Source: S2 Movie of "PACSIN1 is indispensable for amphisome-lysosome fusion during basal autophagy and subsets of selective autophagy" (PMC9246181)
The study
The authors ask whether PACSIN1, a membrane-binding F-BAR protein, takes part in autophagy, the breakdown of cell contents in lysosomes. Most of the work is in cultured human cells; in the nematode C. elegans they test sdpn-1, the worm homolog of the PACSIN genes, including in animals that produce the aggregation-prone protein α-synuclein.

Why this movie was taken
It belongs to a bending (thrashing) assay of locomotion. The animal is an sdpn-1(ok1667) mutant expressing α-synuclein::YFP in its muscles (unc-54 promoter), at the day 1 adult stage. Companion movies show animals without the sdpn-1 mutation and animals at day 5. Worms were recorded in M9 buffer for 30 s and body thrashes were counted. The view is a single greyscale-looking transmitted-light panel at low magnification; YFP fluorescence is not displayed. Scale bar 1 mm. No clock is printed, and the frame interval is not stated (the file has 240 frames, some of them repeats).

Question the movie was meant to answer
How does a day 1 sdpn-1 mutant worm expressing α-synuclein::YFP move in liquid, and how often does its body bend?

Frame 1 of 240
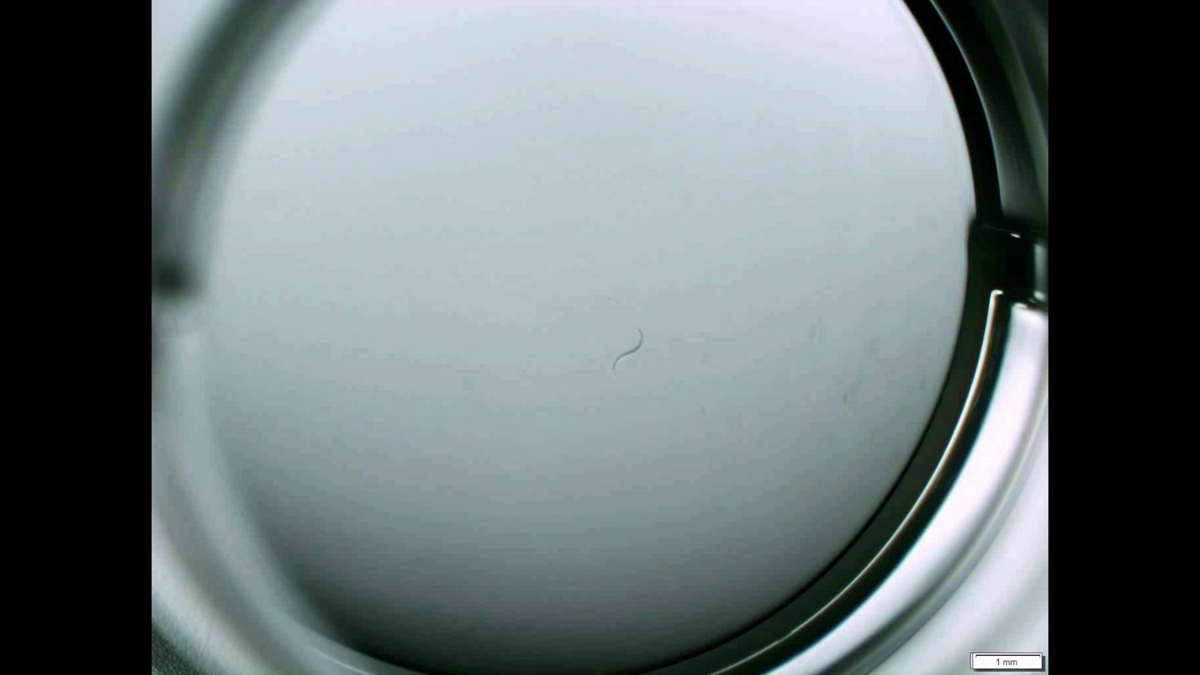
A single adult *C. elegans* hangs in M9 buffer and is bent into an S, with opposite curvature in its two body halves, so muscle on opposite sides is probably shortened at different points along its length. Traced along its curve it is roughly 0.8 mm long, about right for a young adult.

Body-wall muscle runs in four longitudinal strips, two dorsal and two ventral. In worms generally, cholinergic motor neurons excite one side while GABAergic neurons relax the other, and stretch feedback passes the bend along the body. Muscle pulls against a pressurised, elastic cuticle, and in low-resistance liquid this gives fast, whole-body C-shaped thrashes, nearly two per second in healthy young adults.

Here the muscles themselves make α-synuclein::YFP, and the animal lacks normal sdpn-1, the PACSIN homolog. If sdpn-1 supports autophagy, its loss could let aggregates or damaged organelles build up and weaken contraction. SDPN-1 might also act in neurons through membrane trafficking, so thrash rate reports the whole neuromuscular system, and aggregates are not visible in transmitted light.

One posture shows that the body is flexed; it cannot give bending rate or vigour, and head and tail cannot be told apart with confidence at this magnification.

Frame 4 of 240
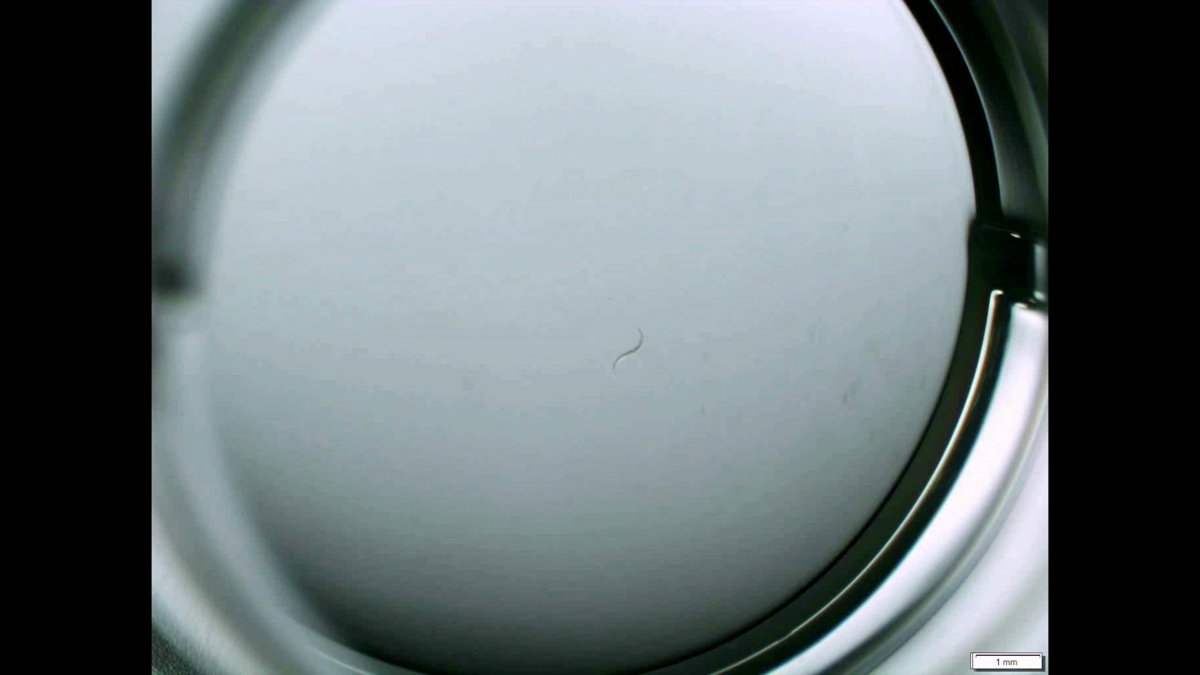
The worm's posture does not change across these four frames: the S-bend keeps the same curvature in both halves of the body, and neither end has swung. No bend has reversed, so no thrash can be counted yet.

This stillness is weak evidence about the muscles. The file contains repeated frames and its frame interval is unknown, so these may be copies of one exposure rather than a real pause. If 240 frames do span the 30 s recording, the interval would be well under half a second, shorter than one full cycle in a vigorous swimmer but long enough for a visible change of shape. A genuine hold would then mean that motor neurons were not alternating dorsal and ventral contraction just then, but it would not show whether the sdpn-1 mutation or α-synuclein was responsible. Later reversals of the bend are needed to judge that.

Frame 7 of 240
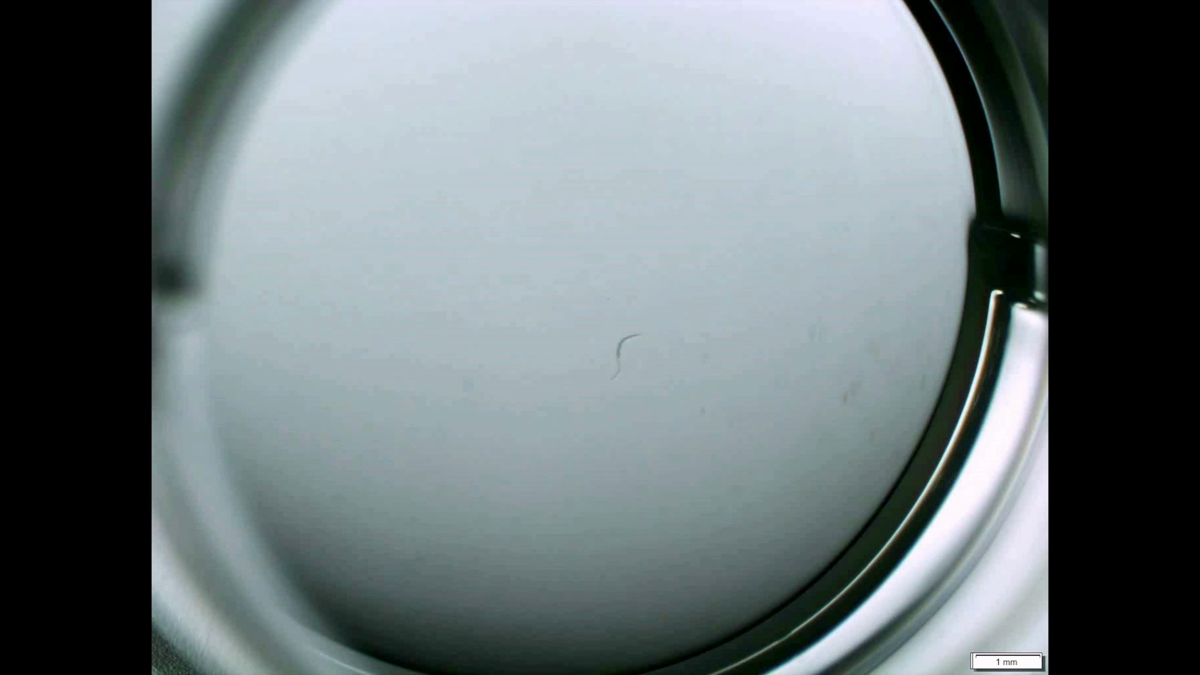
The worm is now swimming: a bend travels along its body, and both halves reverse their curvature, giving roughly half an undulation cycle and the first visible reversal. The upper half first loses its old curve, while the bend in the lower half moves to mid-body and makes a C. That bend then occupies the upper half as an opposite one forms at the lower end, leaving a mirror-image S.

This order suggests that contraction is being passed from segment to segment while the opposing muscle relaxes. The muscles can therefore still alternate despite α-synuclein and the sdpn-1 mutation. Bends run from head to tail in forward swimming, so the lower end is probably the head, unless the worm is reversing.

Shape now changes at every frame, making copied frames a likelier cause of the earlier stillness, though a pause remains possible. If 240 frames span 30 s, this half-cycle took about 0.4 s, but one stroke cannot establish the thrash rate.

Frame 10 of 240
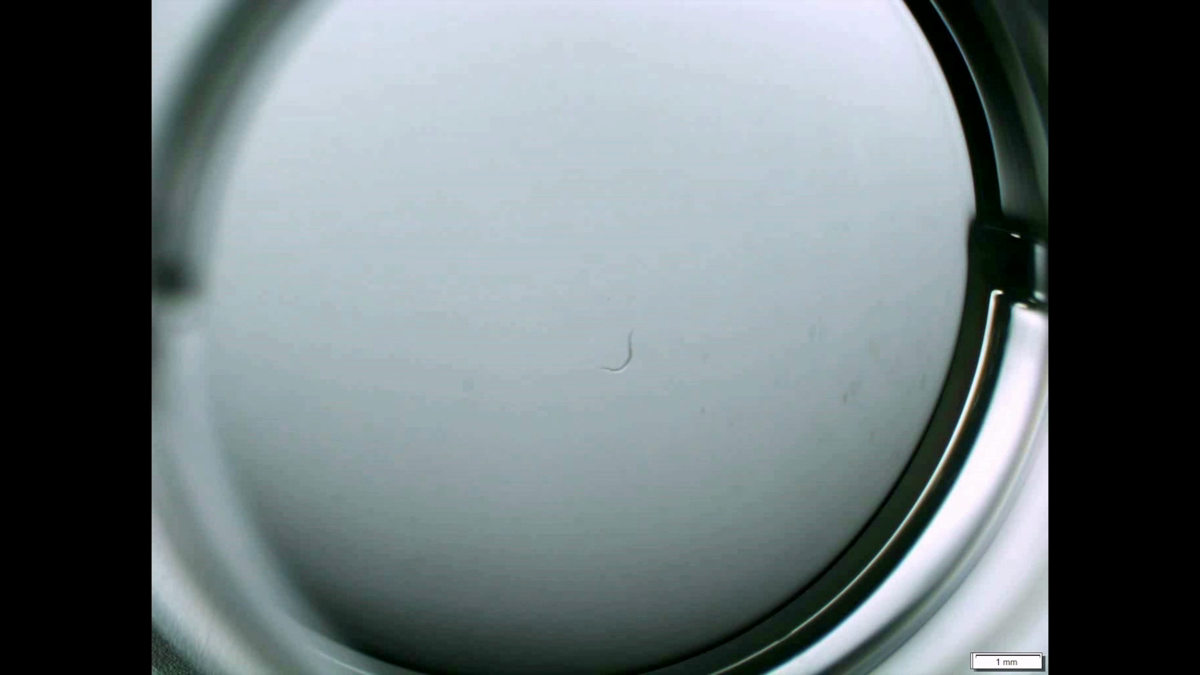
The worm goes straight on into the next stroke. The bend at its lower end deepens and spreads toward mid-body, while the opposite bend in the upper half shrinks toward the upper tip and fades. The S thus becomes a J, with one side now shortened through most of the lower half. The muscle on that side is probably being recruited segment by segment, while the muscle that held the previous bend relaxes.

This second wave runs the same way as the first, which strengthens the reading of the lower end as the head in forward swimming, though reversal is not excluded. The J has not yet become a full opposite S, so this stroke is incomplete.

The worm holds the same shape in frames 7 and 8, then changes sharply, which fits a copied frame better than a pause. Copies make the earlier 0.4 s estimate unreliable. So far, coordination looks intact, but its rate cannot be compared with animals without the mutation.

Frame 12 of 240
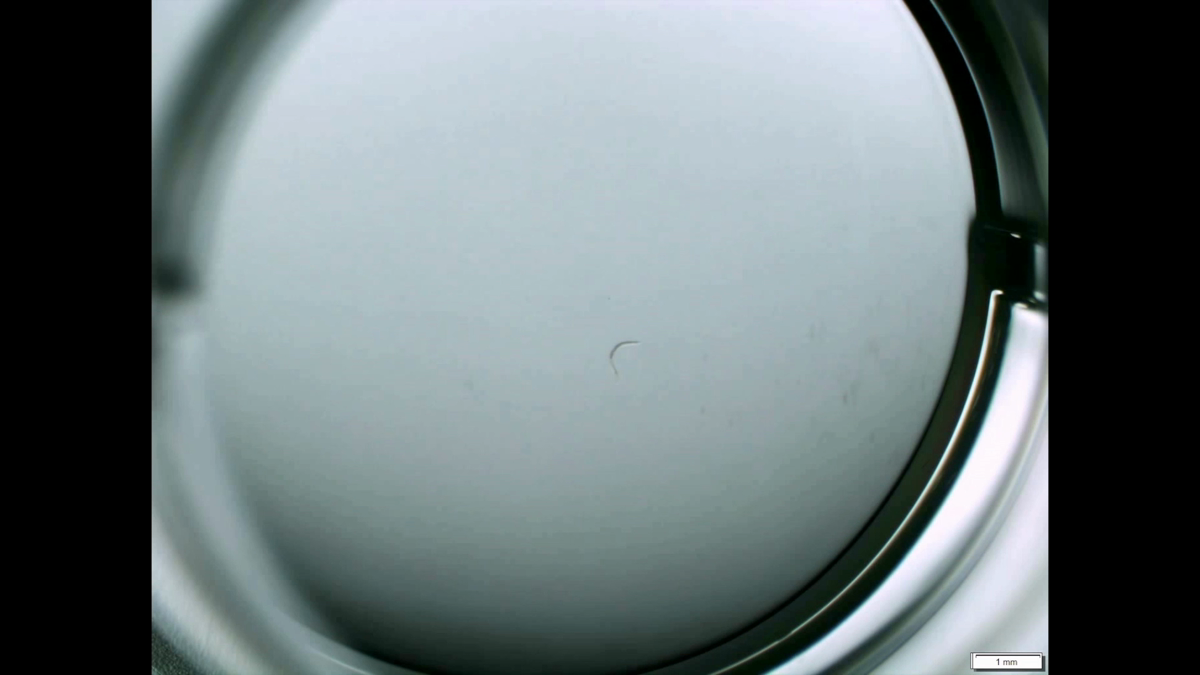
The worm finishes the stroke it had begun, and its next visible posture is bent to the other side, so the side that was shortened along most of the body is now the stretched one. First the bend shifts from the lower half toward the upper tip while the lower end straightens. One frame later the whole body is a C of opposite curvature. Motor neurons have probably switched excitation to the opposing muscle strips as the first side relaxed.

The posture is a whole-body bend, the usual liquid gait, so these α-synuclein-expressing muscles can still reverse the body strongly. The bend's upward shift again fits a head at the lower end, and the new bend, centred toward that end, agrees.

The shapes between the J and the C are absent. In the earlier strokes the wave advanced only about an eighth of a cycle per frame, whereas here it advances nearly half a cycle, so frames are probably missing. The jump is therefore not evidence of a fast swing, and it gives no thrash rate and no measure of the sdpn-1 effect.

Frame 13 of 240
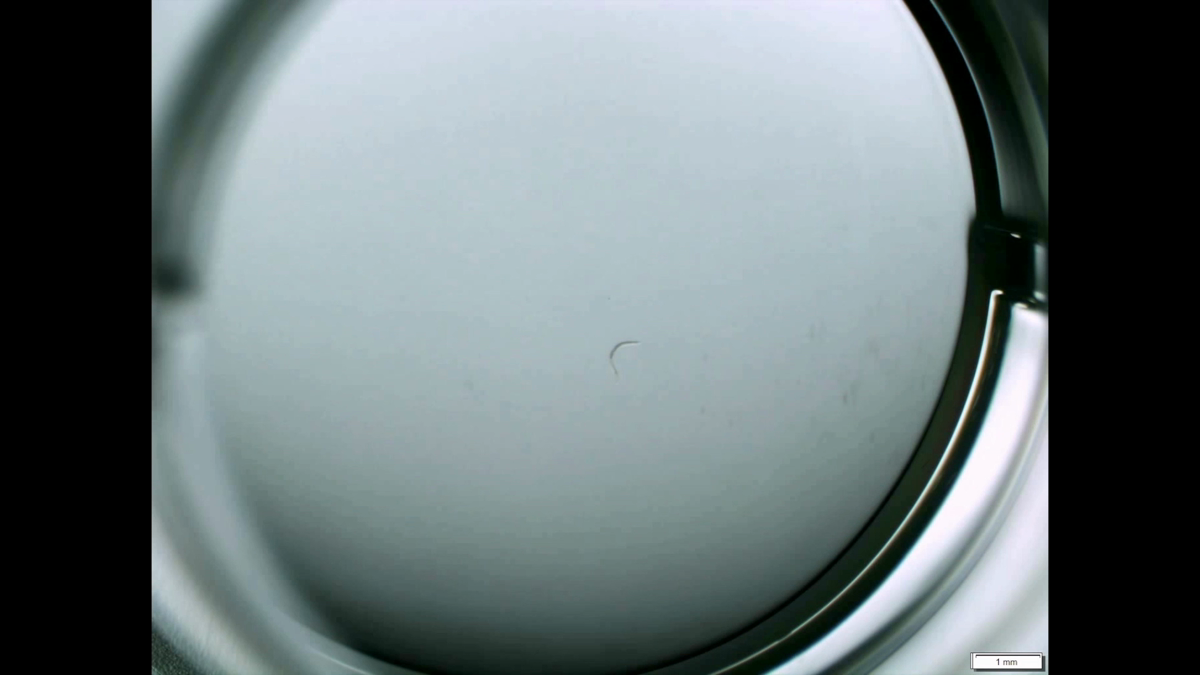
The worm shows no new movement: it keeps the same C, with the deepest curve in the same place and both tips where they were, so no bend travels along the body and no thrash is added to the count.

A real hold would require the muscle on the inside of the C to stay shortened while the opposing strips stayed relaxed, in a body whose elastic cuticle tends to straighten it. Even a brief pause at the end of a stroke would probably let a tip relax or the floating body drift slightly. Such an exact match, straight after a large swing, is therefore more likely a copied frame, like the pair at frames 7 and 8. It should not be read as muscle weakness or stalling caused by α-synuclein or the loss of sdpn-1, though a very short pause cannot be ruled out.

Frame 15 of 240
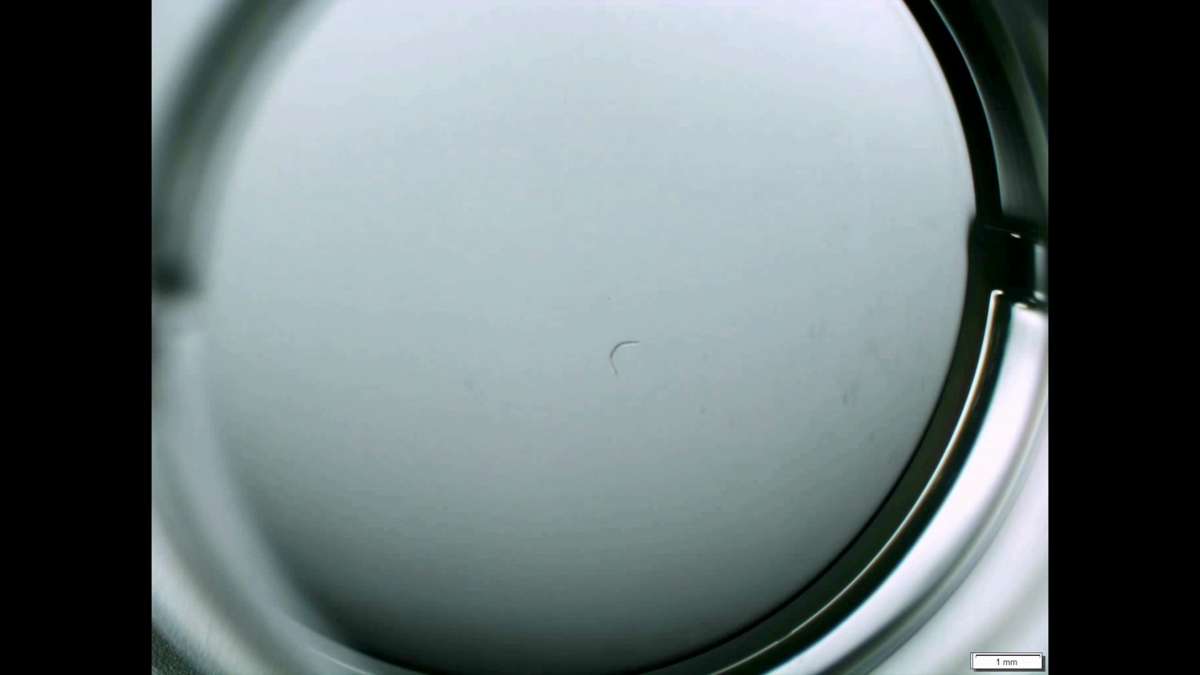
The worm still shows no movement: it holds the same C through frames 14 and 15, with neither tip relaxing nor the body drifting, so no new thrash is added.

The hold now covers four frames, 12 to 15, as long as the still run at the start. If the frames were evenly spaced over 30 s, that would be at least 0.4 s, most of a cycle for a vigorous swimmer, so a real hold would be more than the very short pause I allowed for earlier. It would require sustained contraction on the inside of the C, with the motor circuit failing to switch sides. A body floating in M9 would probably not stay so exactly in place, so repeated frames remain the likelier explanation. The stillness therefore says little about the effect of α-synuclein or sdpn-1 loss, and counting it as real time could make the thrash rate look falsely low.

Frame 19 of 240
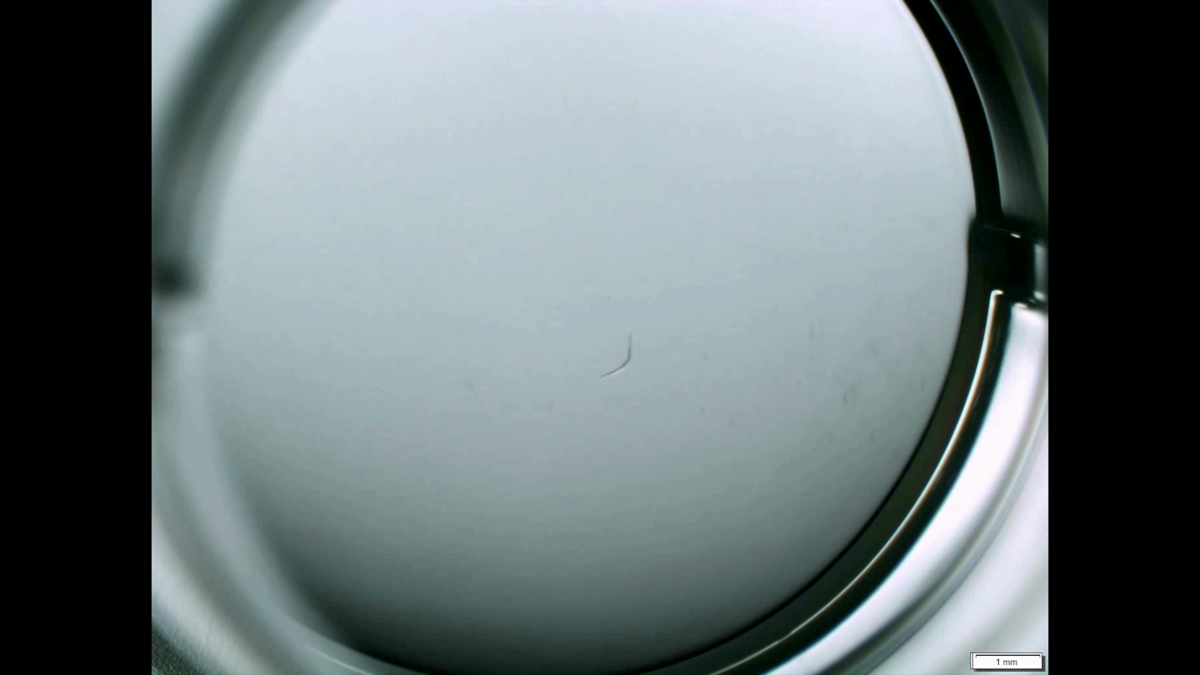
The worm resumes swimming and throws its body to the other side, and this time the wave that reverses the C can be followed. The lower half straightens and its tip swings across, starting an opposite bend there while the old bend persists near the upper tip. That gives an S, then the new bend reaches mid-body as the upper end straightens. Motor neurons are probably recruiting the opposing muscle strips one segment after another as the previously shortened side relaxes.

Mid-body has now changed side four times, three of them in steps that can be followed, and the bends again travel from the lower end upward, so a head at that end in forward swimming remains the better reading; backward swimming would look similar with the ends exchanged. The worm barely changes place, as expected for thrashing in low-resistance liquid.

The prompt, orderly stroke after the hold argues against lasting muscle failure at day 1. It does not show whether the hold was real, and a mild slowing from α-synuclein or sdpn-1 loss could still be present.

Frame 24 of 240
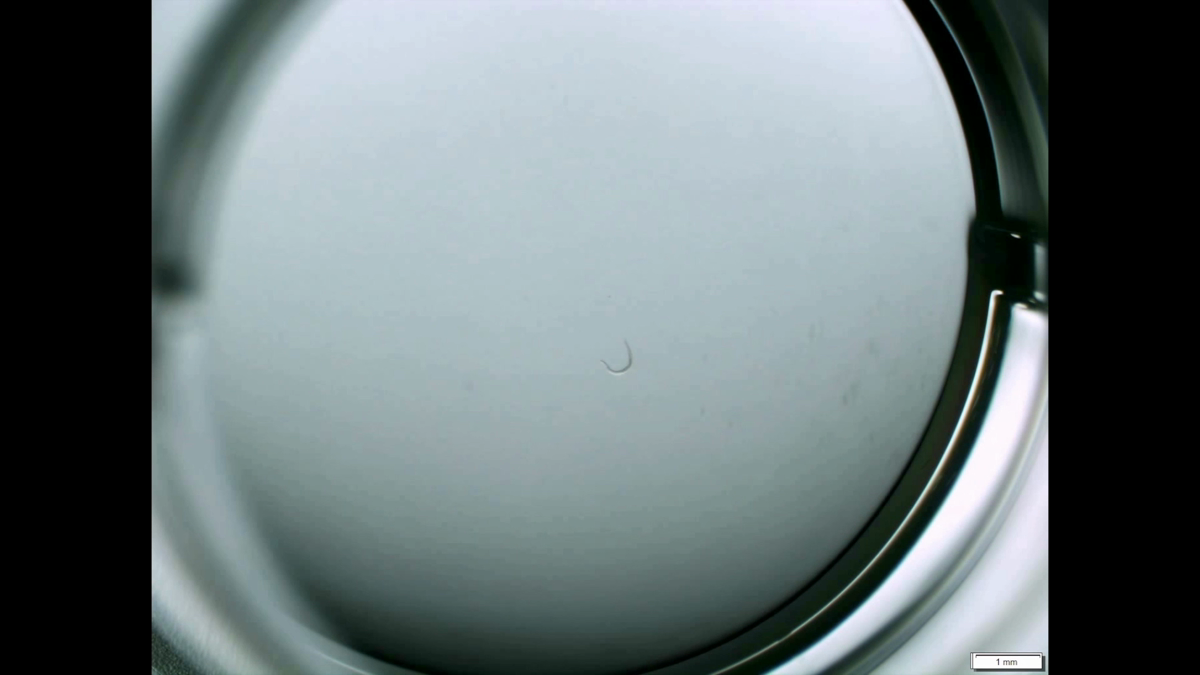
The worm carries on with the alternating rhythm. After matching postures in frames 19 and 20, an opposite bend starts at the lower tip while the old one moves into the upper end, giving an S; by frame 23 the new bend nears mid-body and the upper end has straightened. Motor neurons are probably again recruiting the opposing muscle strips in sequence from the lower end, which still fits a head there during forward swimming.

By frame 24 the body is a deep C bent to the same side as in frame 19. To get there the new bend must have passed along the body and the first side contracted strongly again, so about half a cycle went unseen; an aborted stroke is possible but less likely.

A similar jump came at frame 12, just before the hold, which strengthens the case for missing frames. The deep C shows that these muscles can still bend the body strongly at day 1, but counting only visible reversals would underestimate the thrash rate.

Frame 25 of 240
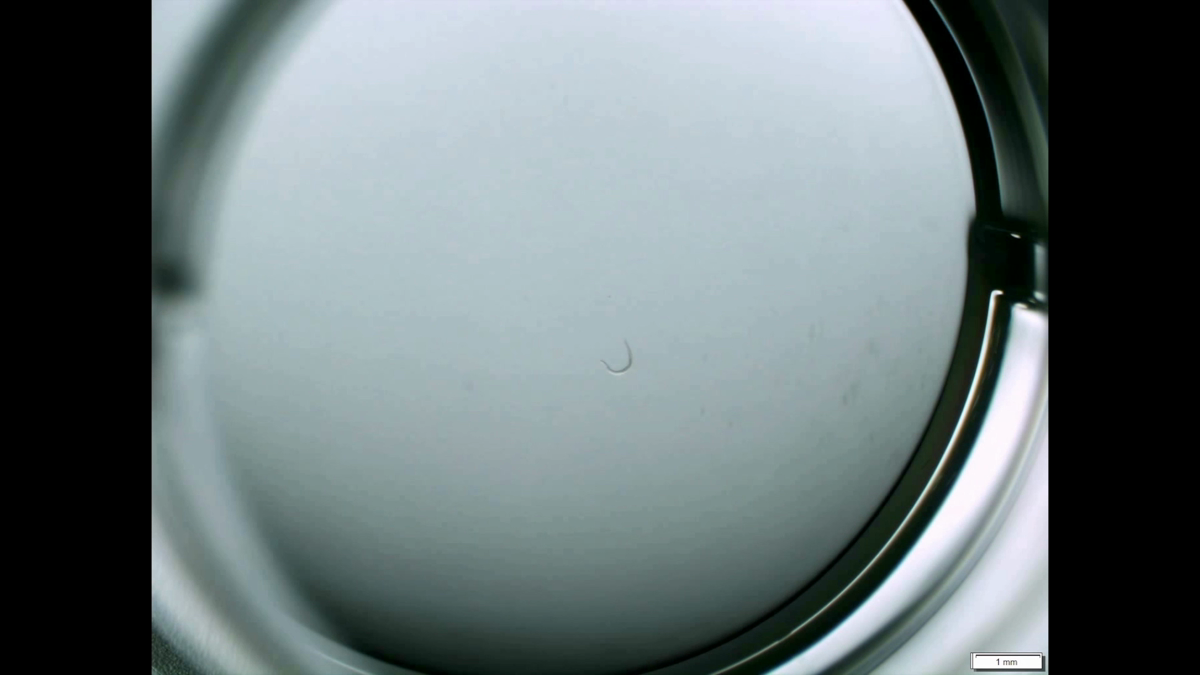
The worm does not visibly move between frames 24 and 25: it keeps the same deep C, with both tips in place and no bend travelling along the body, so no thrash is added.

The sequence matches the one at frames 12 and 13, when an abrupt jump to a deep C was also followed by an exact hold. The two jumps lie twelve frames apart, which hints at a regular skip-and-repeat in the file rather than a worm that stalls whenever it is strongly bent. Two instances are too few to be sure, and a brief pause at the end of a stroke, with the inner muscle strips still contracted, remains possible.

If skips and repeats do come together, the frames distort timing both ways: holds look like pauses, while unseen strokes are lost from the count. Neither this stillness nor the jump before it shows an effect of α-synuclein or sdpn-1 loss on the motor circuit or muscle.

